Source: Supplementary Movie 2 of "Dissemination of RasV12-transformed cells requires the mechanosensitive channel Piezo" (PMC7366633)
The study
The authors switch on transgenes in intestinal stem cells and enteroblasts of adult female flies with the temperature-sensitive driver esg-ts, and ask whether and how cells leave the gut and what the mechanosensitive channel Piezo does in this.

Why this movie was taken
It is the control (esg-ts only, no RasV12 or Raf transgene) for ex vivo live imaging, at day 2 of induction. GFP (green) marks the stem cells and enteroblasts; nothing else is labelled. The dissected posterior midgut is held at both ends in vacuum grease, in culture medium under a cover glass. Single panel, confocal z-projection of a 25 µm stack; an arrow in the first frame points towards posterior (lower left). The described duration is 4 h; the printed clock runs from 00:14:00 to 04:00:16 (h:min:s). The frame interval is not stated. Scale bar 250 µm.

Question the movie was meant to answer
Over about 4 h, what do the GFP-marked cells do in shape, outline and position, and is any GFP-positive material seen outside the gut?

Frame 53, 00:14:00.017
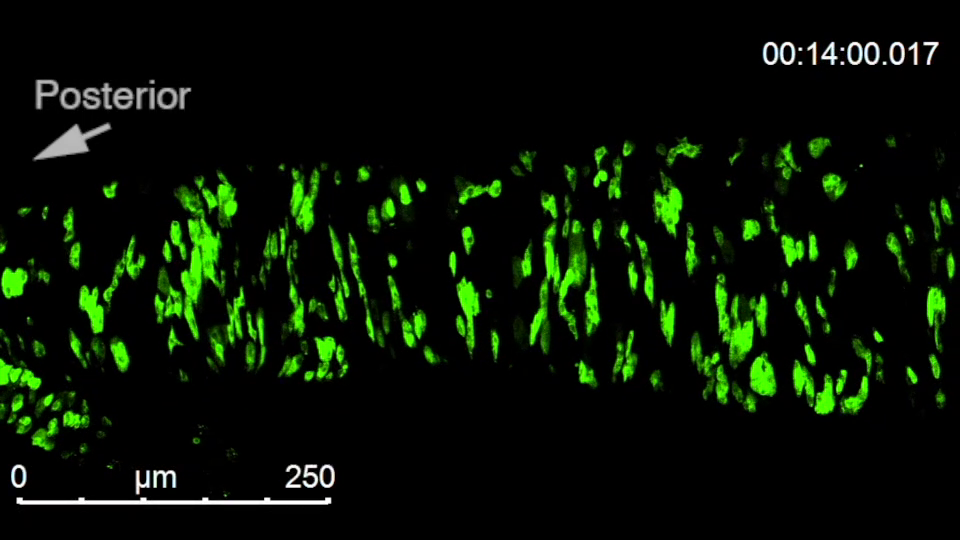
The posterior midgut is a tube of absorptive enterocytes and scattered enteroendocrine cells, resting on a basement membrane wrapped in visceral muscle. Small stem cells sit basally, against that membrane. They divide to renew themselves and produce enteroblasts, most of which enlarge into enterocytes, while spent cells are normally shed into the lumen. The esg driver marks stem cells and enteroblasts with GFP; without RasV12 or Raf, this control shows what these progenitors do by themselves in a dissected, pinned gut, and whether any leave basally, through the membrane and muscle.

At 14 min the progenitors form a dispersed population, singly, in pairs and in tight nests, and the dark spaces between them are presumably filled by unlabelled enterocytes. Many are spindle-shaped, with their long axes around the gut's circumference, probably following the circular muscle beneath; a few have pointed processes, as in the three-cornered cell in the close-up. Some larger, dimmer cells may be enteroblasts losing esg activity as they differentiate, though depth could also dim them. Nearly all the GFP lies within the gut's outline. The crowded group beside its posterior end is probably the base of a Malpighian (renal) tubule: in other work the tubules join the gut at the midgut-hindgut junction, and about two-thirds of cells in their ureter and lower segment are esg-positive renal stem cells [PMC7093152]. A fold of gut is the alternative. The few faint specks near it are a baseline, not evidence of exit.

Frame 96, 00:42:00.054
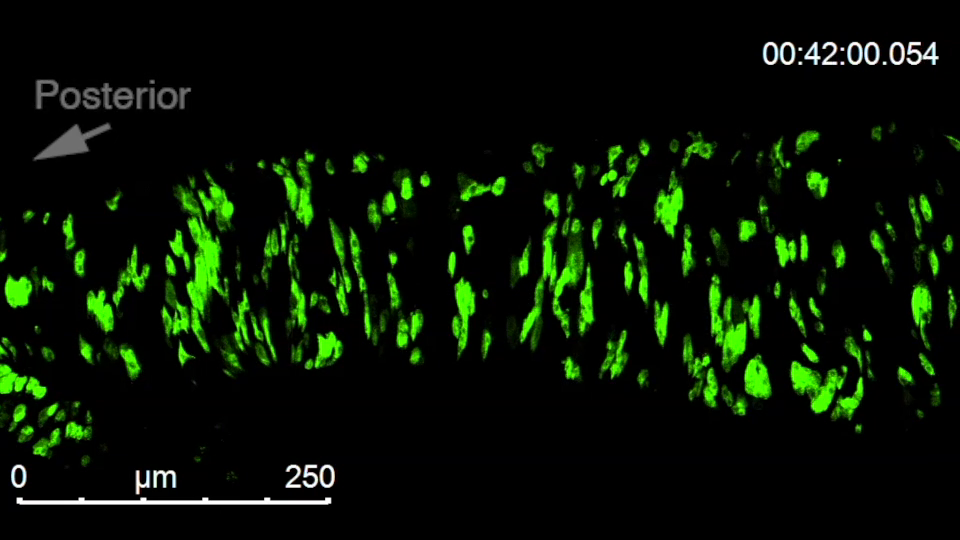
The gut wall shortens from both ends, and the progenitors are carried with it. Neighbouring nests and spindle cells keep their order and spacing while cells toward both ends edge toward the middle, a lengthwise shortening of 2–3 per cent. Both ends creep slowly until about 36 min and then make most of their move together between 38 and 42 min, when the posterior cells also swing about 10 µm toward the margin facing the outside specks. A step shared by both ends within a few minutes fits a slow contraction of visceral muscle, or a sudden slip or release of tension in the pinned tissue, far better than migration of individual cells.

Most cells keep their shape. The lone cell at the posterior margin shrinks to a sliver by about 24–26 min, almost between one time point and the next, and partly returns by 42 min; that is more likely tilting through the imaged depth than retraction. A small GFP-positive body appears at the anterior margin by 38 min, beside a large nest. The gut may have rolled it into view; on its own it does not show exit. The specks outside have not increased.

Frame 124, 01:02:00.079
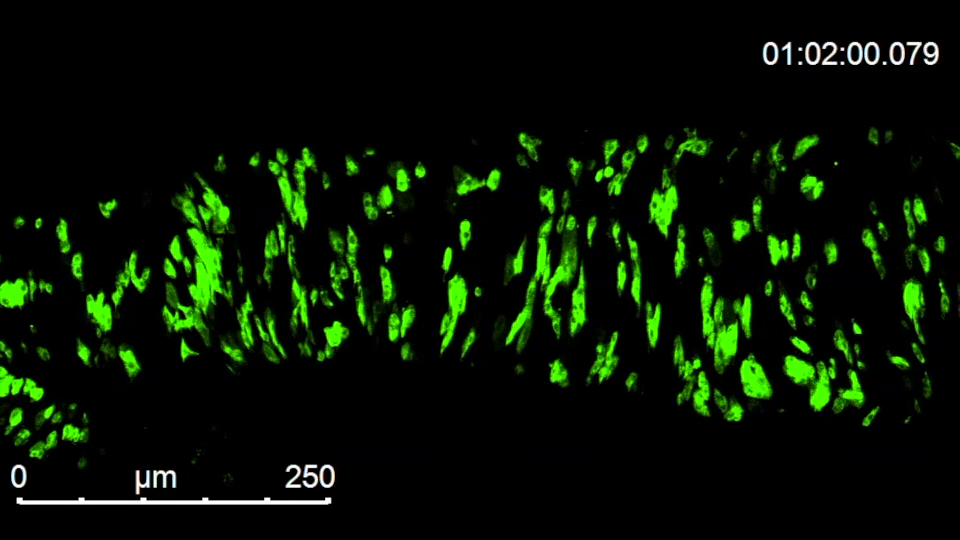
The gut wall now shortens mainly along one margin, and the progenitors ride along without changing their arrangement. On the margin facing the outside specks, nests just anterior of the three-cornered cell move up to about 9 µm anteriorly while mid-gut cells move 7–14 µm posteriorly, so the stretch between them loses roughly a fifth of its length. Elsewhere cells shift posteriorly by less than 10 µm, and the dense posterior nest hardly moves. Because nests travel with their neighbours, pull from visceral muscle or release of tension in the pinned tissue explains this better than crawling; its one-sidedness bends the tube as well as shortening it.

The small body at the anterior margin broadens into a spindle-like cell, about 12 µm long by 56 min and 16 µm by 1:02, and dimmer cells appear alongside it. The turning tissue is probably carrying progenitors from the hidden side into view, rather than releasing one.

In the close-up, spindle cells, nests and the large, faint cells keep their outlines; no division or detachment is evident, and the faint cells show no clear loss of GFP over these 20 min. GFP-positive specks outside have not increased; if anything they dim.

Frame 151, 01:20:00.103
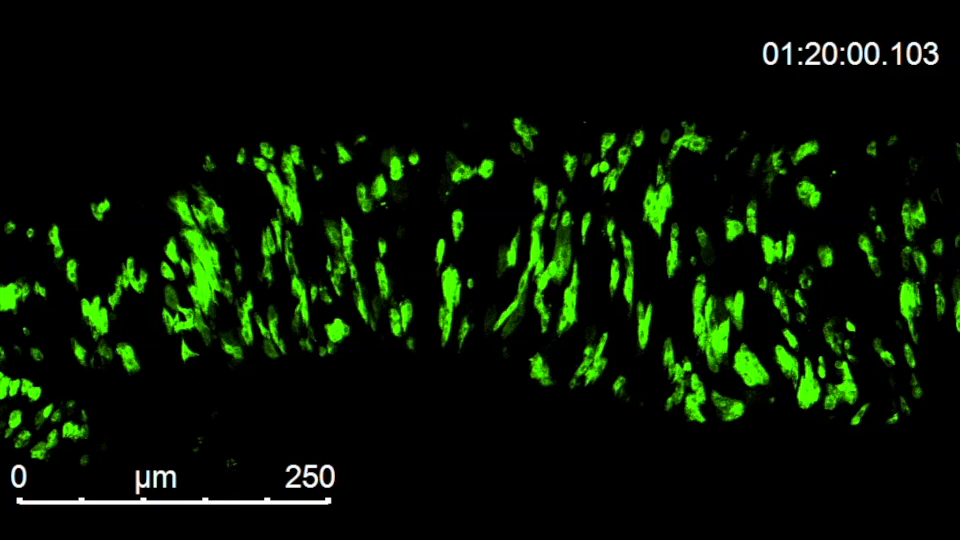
The gut wall is now shearing as well as shortening, and the progenitors still move with it as passengers. Midway along the gut, cells on the margin facing the outside specks shift 10–15 µm posteriorly, two to three times as far as those across the tube, so the long spindle group leans over. The three-cornered cell and the dense posterior nest barely move, so the tissue between compresses. The shift is spread over many minutes, which suggests slow tonic shortening of visceral muscle or release of tension rather than peristalsis.

Farther anterior, cells near both margins edge inward by about 4 µm. Rolling alone would carry both margins the same way, so circular muscle may also be narrowing the tube here. The spindle-like cell at the anterior margin lengthens further, to about 22 µm, as more of it comes into view.

Individual spindle cells and nests remain recognisable, with no clear division or detachment. The faint, possibly differentiating cells persist without a definite GFP change, and specks outside have not increased.

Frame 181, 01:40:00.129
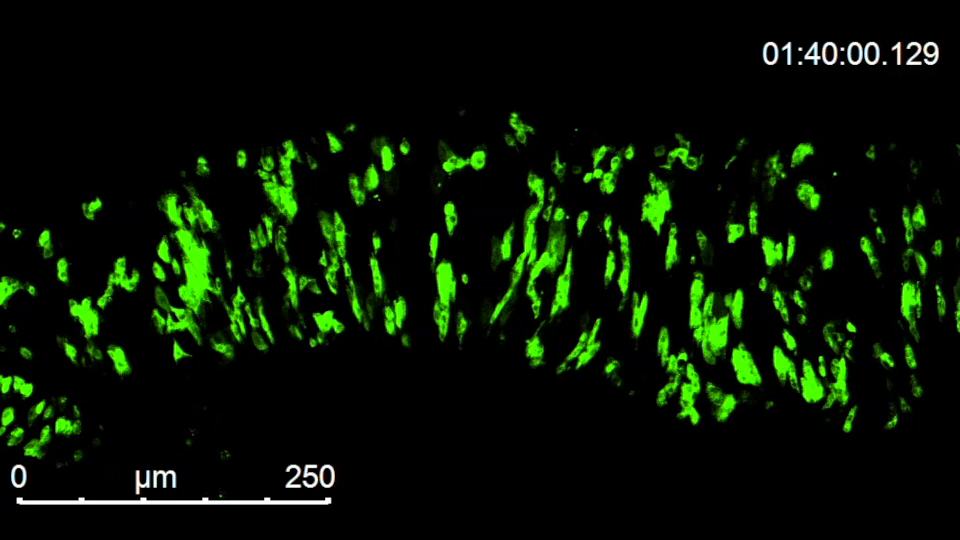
Some progenitors now change shape on their own while the gut wall still carries the population. The nest midway along the margin facing the outside specks puts out a thin process by about 1:26. It lengthens to about 17 µm by 1:32, reaching toward the spindle group, and is still about 16 µm long at 1:40. An actin-driven protrusion sampling the basal surface is plausible: injured guts make stem cells extend such protrusions, whereas in undamaged guts they are largely immotile [PMC8660829], so dissection stress could contribute. Stretching, or tilting into the imaged depth, could also reveal one. It points into the gut, and the neighbouring nest shifts with its parent, so this is neither exit nor clear crawling. A nest across the tube also thins into branches, and a compact one farther posterior becomes angular.

That margin moves steadily inward by 10–15 µm. The opposite margin stays put directly across from it but bulges outward by up to about 8 µm farther posterior, so the tube is arching. The three-cornered cell and dense posterior nest now creep posteriorly too. No division or detachment is evident. The outside specks drift with the tissue and brighten slightly; one extra faint point appears, too small to call a cell.

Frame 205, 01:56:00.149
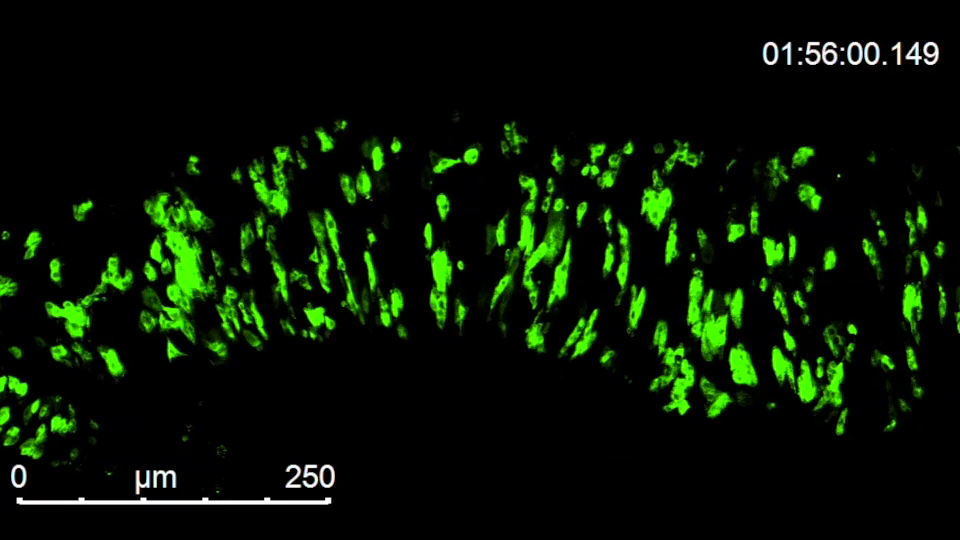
The opposite side of the gut wall now catches up, so the shear noted earlier partly relaxes. Midway along, cells on that side shift about 6 µm posteriorly while the long spindle group's other end moves only half as far, and the group stands straighter. The margin facing the outside specks still draws inward by about 10 µm, but the far anterior progenitors hardly move. Uneven slow muscle shortening, or tension released at different times, would fit. The process from the mid-gut nest rides inward with its parent and keeps its length of about 16 µm, so it is a lasting extension rather than a brief flicker.

Near the posterior end, a lobed nest travels about 12 µm posteriorly and spreads, while the branched nest beside it moves roughly half as far. The elongated progenitor between them thins into a longer strand, probably drawn out as the nests separate, though active protrusion could contribute. From about 1:46–1:50 the first small GFP-positive dots appear beside this strand and along the lobed nest, so material is being left behind, or coming into view, as the tissue stretches.

The three-cornered and faint cells persist, and no clear division is visible. No cell-sized GFP-positive body has left the gut. The outside specks have brightened back toward their earlier level without becoming more numerous, which suggests that they shift in depth.

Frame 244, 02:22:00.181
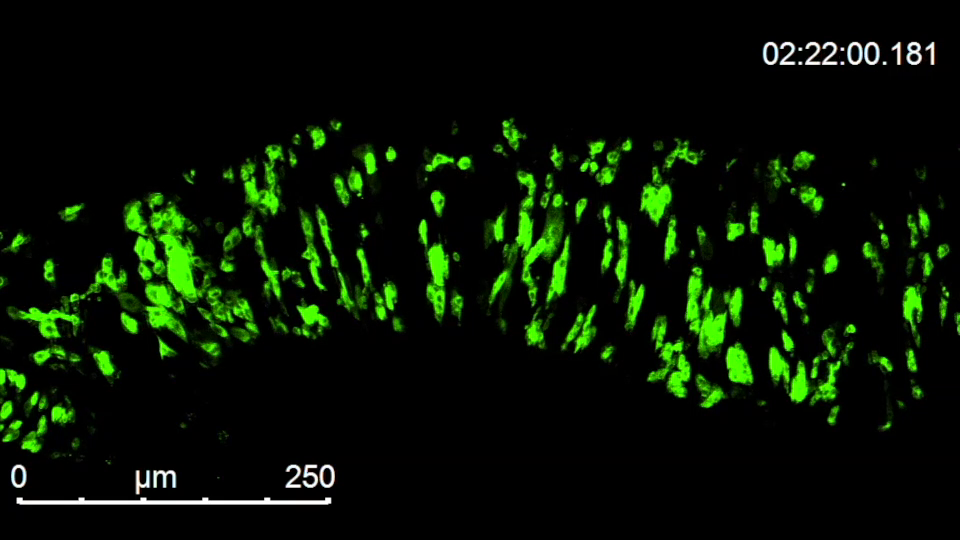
The posterior gut wall keeps stretching locally, and a strand of progenitor material there is drawn into beads. The lobed nest travels steadily posteriorly by another 20 µm or so, while the branched nest moves only a few micrometres. The strand between them, already thinning, becomes a row of rounded beads from about 2:08, most still joined by a fine thread to the branched nest. A process pulled thin can bead as its membrane and cortex yield under tension, but a dying cell fragmenting in cultured tissue would look similar; the largest bead, about 7 µm across with a dim centre, could even be a small rounded cell. Without a death or membrane marker I cannot tell. The lobed nest meanwhile extends slender arms, and the GFP-positive dots beside it multiply, all within the gut's outline.

The large dense nest loosens: a cell at its posterior edge becomes distinct around 2:04–2:08, and a big, faint, possibly differentiating cell beside it shows more clearly. Cells shifting or rotating into view explain this better than division. The three-cornered cell creeps posteriorly with its neighbours, while the anterior half is nearly still. The spindle-like cell at the anterior margin shortens from about 24 to 17 µm.

No intact progenitor is seen leaving, and the outside specks have not increased.

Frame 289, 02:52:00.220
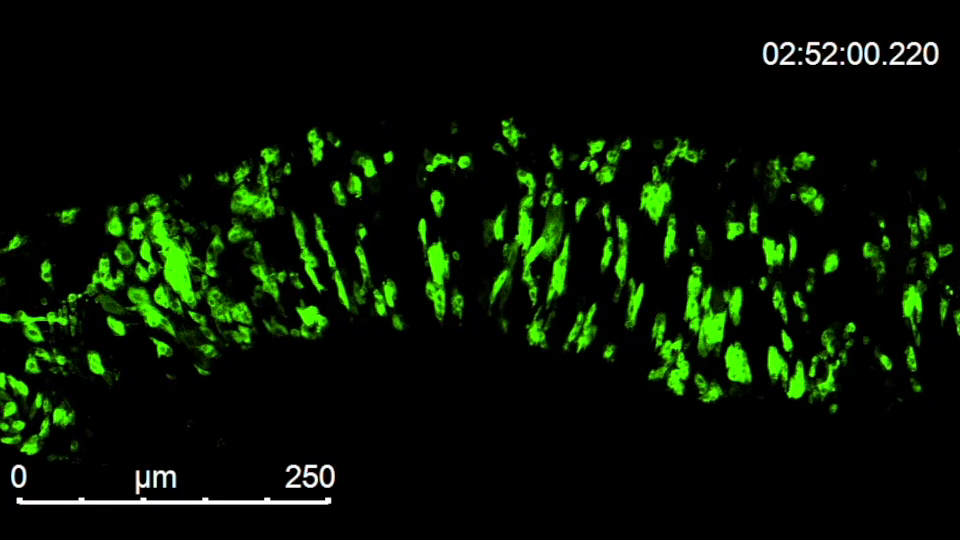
The posterior gut wall finishes a slow pull and comes nearly to rest, opening out its progenitor population. The dense nest's posterior cells shift about 10–12 µm posteriorly, mostly before 2:38, while its core hardly moves, so individual cells become distinct and the large faint cell travels with them. As that cell and the bright spindle beside it pull away, thin bridges up to about 10 µm long appear in the gaps between them and the nest, from about 2:26–2:34. Their timing fits processes drawn out of cells that stay attached, though active extension could contribute. No new pair clearly arises from one cell, so tissue spreading explains this better than division. The anterior half stays almost still.

The lobed nest also slows after 2:36. Its arm is now a thin, straight strand, consistent with stretching. The beads beside it persist for 30 minutes, and the nearby dots form short rows at right angles to the arm. They may lie along the muscle lattice; whether they are process remnants or dying-cell fragments remains unresolved.

At the anterior margin, a slender process fades and the nearby spindle-like cell shrinks from about 17 to 7 µm, probably by tilting out of the imaged depth. At the posterior margin, beyond the three-cornered cell, a small faint body becomes clear, level with a crescent-shaped marginal progenitor, so it probably lies in the wall. No intact cell is seen leaving, and the outside specks become fainter.

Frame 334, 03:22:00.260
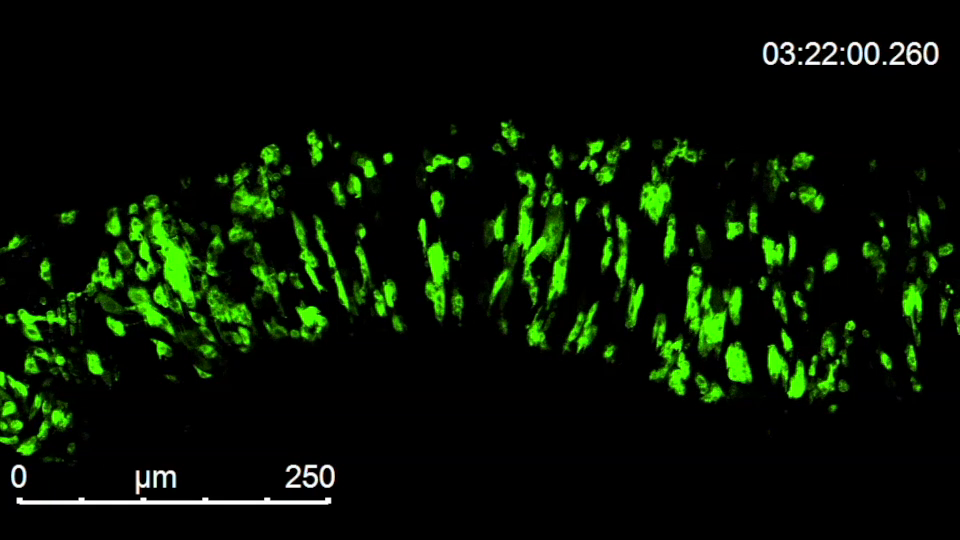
The gut wall has come almost to rest, and the progenitors rest with it. Spindle cells, nests and the three-cornered cell stay within about a micrometre of where they were, while the pinned tissue probably approaches mechanical balance. That near-stillness strengthens the view that the earlier movement was mostly tissue-borne, since actively crawling cells would probably have kept changing places. The thin bridges between the large faint cell, the bright spindle and the dense nest also hold.

Near the posterior end, the lobed nest's arm stays straight, but the lobe at its far end draws back by a few micrometres and rounds into a knob about 9 µm across by about 3:02. Recoil after the pull is possible, and so is active retraction or local loss of attachment. The beads and dot rows beside it persist in a ladder-like order, over an hour after they appeared. This fits material held in place, perhaps against the muscle lattice, but does not settle whether it came from a torn process or a dying cell.

The small body at the posterior margin grows brighter and longer, to about 8 µm, without moving. Because it stays level with the neighbouring marginal cells, slow settling or rolling of the wall into the imaged depth explains it better than exit, though without a boundary marker that is a guess. No division or departure of a cell is evident, and the outside specks are barely detectable.

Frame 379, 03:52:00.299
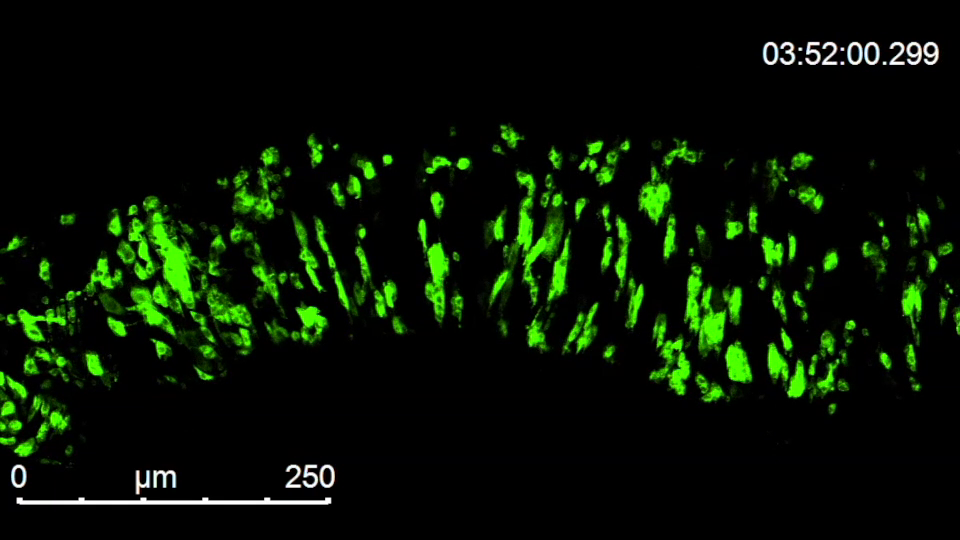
The progenitors stay settled in a nearly stationary gut wall. Nests and spindle cells keep their neighbours and orientation, and the margin near the posterior end sags inward by only a micrometre or two, so the pinned tissue has probably reached mechanical balance. Since order persists now that the carrying motion is gone, the cells look anchored to one another and to the basement membrane.

The bridges drawn out earlier are retained. The progenitor beside the large faint cell keeps its pointed process in the same place and at much the same length, with no sign of fresh outgrowth or withdrawal, which suits a lasting attachment better than exploratory movement. The faint cell keeps its GFP, so its differentiation remains unproven. The bead and dot rows stay in place, neither dispersing nor clearly being cleared, and their origin remains open.

Along the posterior margin, the small body beyond the three-cornered cell brightens a little more and two fainter ones join it, while cells at the opposite margin edge slightly inward. A slight residual roll of the tube would produce both; escape of cell fragments is the alternative and cannot be ruled out. No division or departure is evident. Over the recorded hours, esg-positive cells deform and ride with the tissue, but no intact GFP-positive cell is seen leaving; the outside specks have nearly vanished. Exit outside the imaged depth cannot be excluded.

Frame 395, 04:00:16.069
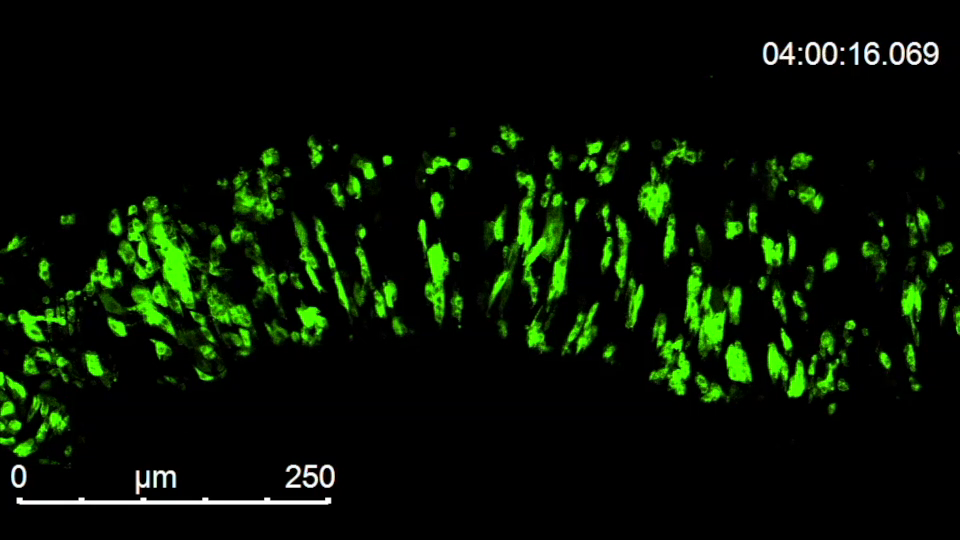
The progenitors stay anchored in a gut wall that has stopped moving. Over these last eight minutes, nests, spindle cells and the three-cornered cell hold their places and outlines to within about a micrometre. The progenitor beside the large faint cell keeps its pointed process, and the bead and dot rows near the posterior end remain, so their origin stays unresolved.

The stillness does not look like general cell death: nearly all the cells keep their GFP, which would probably leak from ruptured cells. The faint cell's steady GFP says little about differentiation, because GFP can outlast the driver's activity by many hours. Likewise, the lack of a clear division over four hours is unsurprising: in other work, labelled progenitors did not divide in healthy explanted guts [PMC9578704].

No intact GFP-positive cell is seen leaving the gut. The three small bodies along the posterior margin remain, the largest about 8 µm long, and without a marker for the gut boundary they can be placed only by their level with the marginal progenitors, probably in the wall. Without RasV12 or Raf, these progenitors deform modestly and ride with the tissue, though events beyond the imaged depth would be missed.

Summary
Stem cells and enteroblasts sit basally against the basement membrane and visceral muscle, where stem-cell division and enteroblast differentiation renew the gut lining. At 14 min the GFP-positive progenitors lie singly and in nests, many elongated around the circumference. From then until about 1:56 the gut wall shortens (with a shared step of both ends at 38–42 min), shears and arches, drawing its mid-gut margin inward by up to about 30 µm. The progenitors ride along, mostly keeping their neighbours. Slow muscle shortening or release of tension in the pinned tissue is the likely cause, with rolling bringing some cells into view and taking others out.

A mid-gut nest extends a process of about 16 µm from about 1:26 and keeps it to the end. Near the posterior end, local stretching draws a strand thin; dots appear beside it from about 1:46–1:50 and beads replace it from about 2:08. The dense posterior nest opens into distinguishable cells between about 2:04 and 2:52, with thin bridges left between some of them, while the anterior half barely moves. By 3:22 the wall is almost still, and cell positions hold until 4:00. No division is clearly seen.

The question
The movie answers the question partly. GFP-positive cells mostly keep their outlines, with modest shape changes: some thin, branch or gain processes (1:26–2:38), and the three-cornered cell looks rounder by 3:22. They shift by tens of micrometres, mainly with the gut wall; 1:20, 1:56 and 3:22 show this against 14 min. Limited crawling cannot be excluded, though undamaged stem cells are largely immotile in other work [PMC8660829].

GFP-positive specks lie outside from 14 min, so their origin predates the recording; they dim, brighten again around 2:00 and have nearly vanished by 4:00, as expected if they drift in depth, and they do not accumulate. In the paper's RasV12 movie, by contrast, a cloud of specks gathers beside a marked site by 4 h. Three small GFP-positive bodies brighten along the posterior margin here, the first clear by 2:52 and all three present by 3:52; they lie level with the marginal cells and probably belong to the wall, but could be fragments. No intact cell is seen leaving. The unlabelled gut boundary, 25 µm depth and single gut prevent a firm claim that exit never occurs.

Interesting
First, the beads and dot rows near the posterior end, which begin by about 1:50, keep a ladder-like order from about 2:22 to 4:00. They could be remnants of a torn process held against the muscle lattice, or fragments of a dying cell. Confidence in the persistence is high, in the origin low. Muscle, membrane and caspase reporters would separate these.

Second, spindle-shaped progenitors keep their neighbours and circumferential bias while the wall moves (14 min to 4:00), suggesting anchorage guided by circular muscle. The pattern is clear; the cause is uncertain. Muscle labelling and integrin knockdown in progenitors would test it.

Third, posterior progenitors appear rounder and more separate by 3:22, joined in places by thin bridges that appear as they part (2:26–2:38), whereas mid-gut spindles persist. Local stretch may reshape them and draw out their attachments, but rotation into view or culture stress could look similar. Confidence is low to moderate. Deeper imaging, controlled stretching, and calcium imaging with and without Piezo could test for a mechanical response.

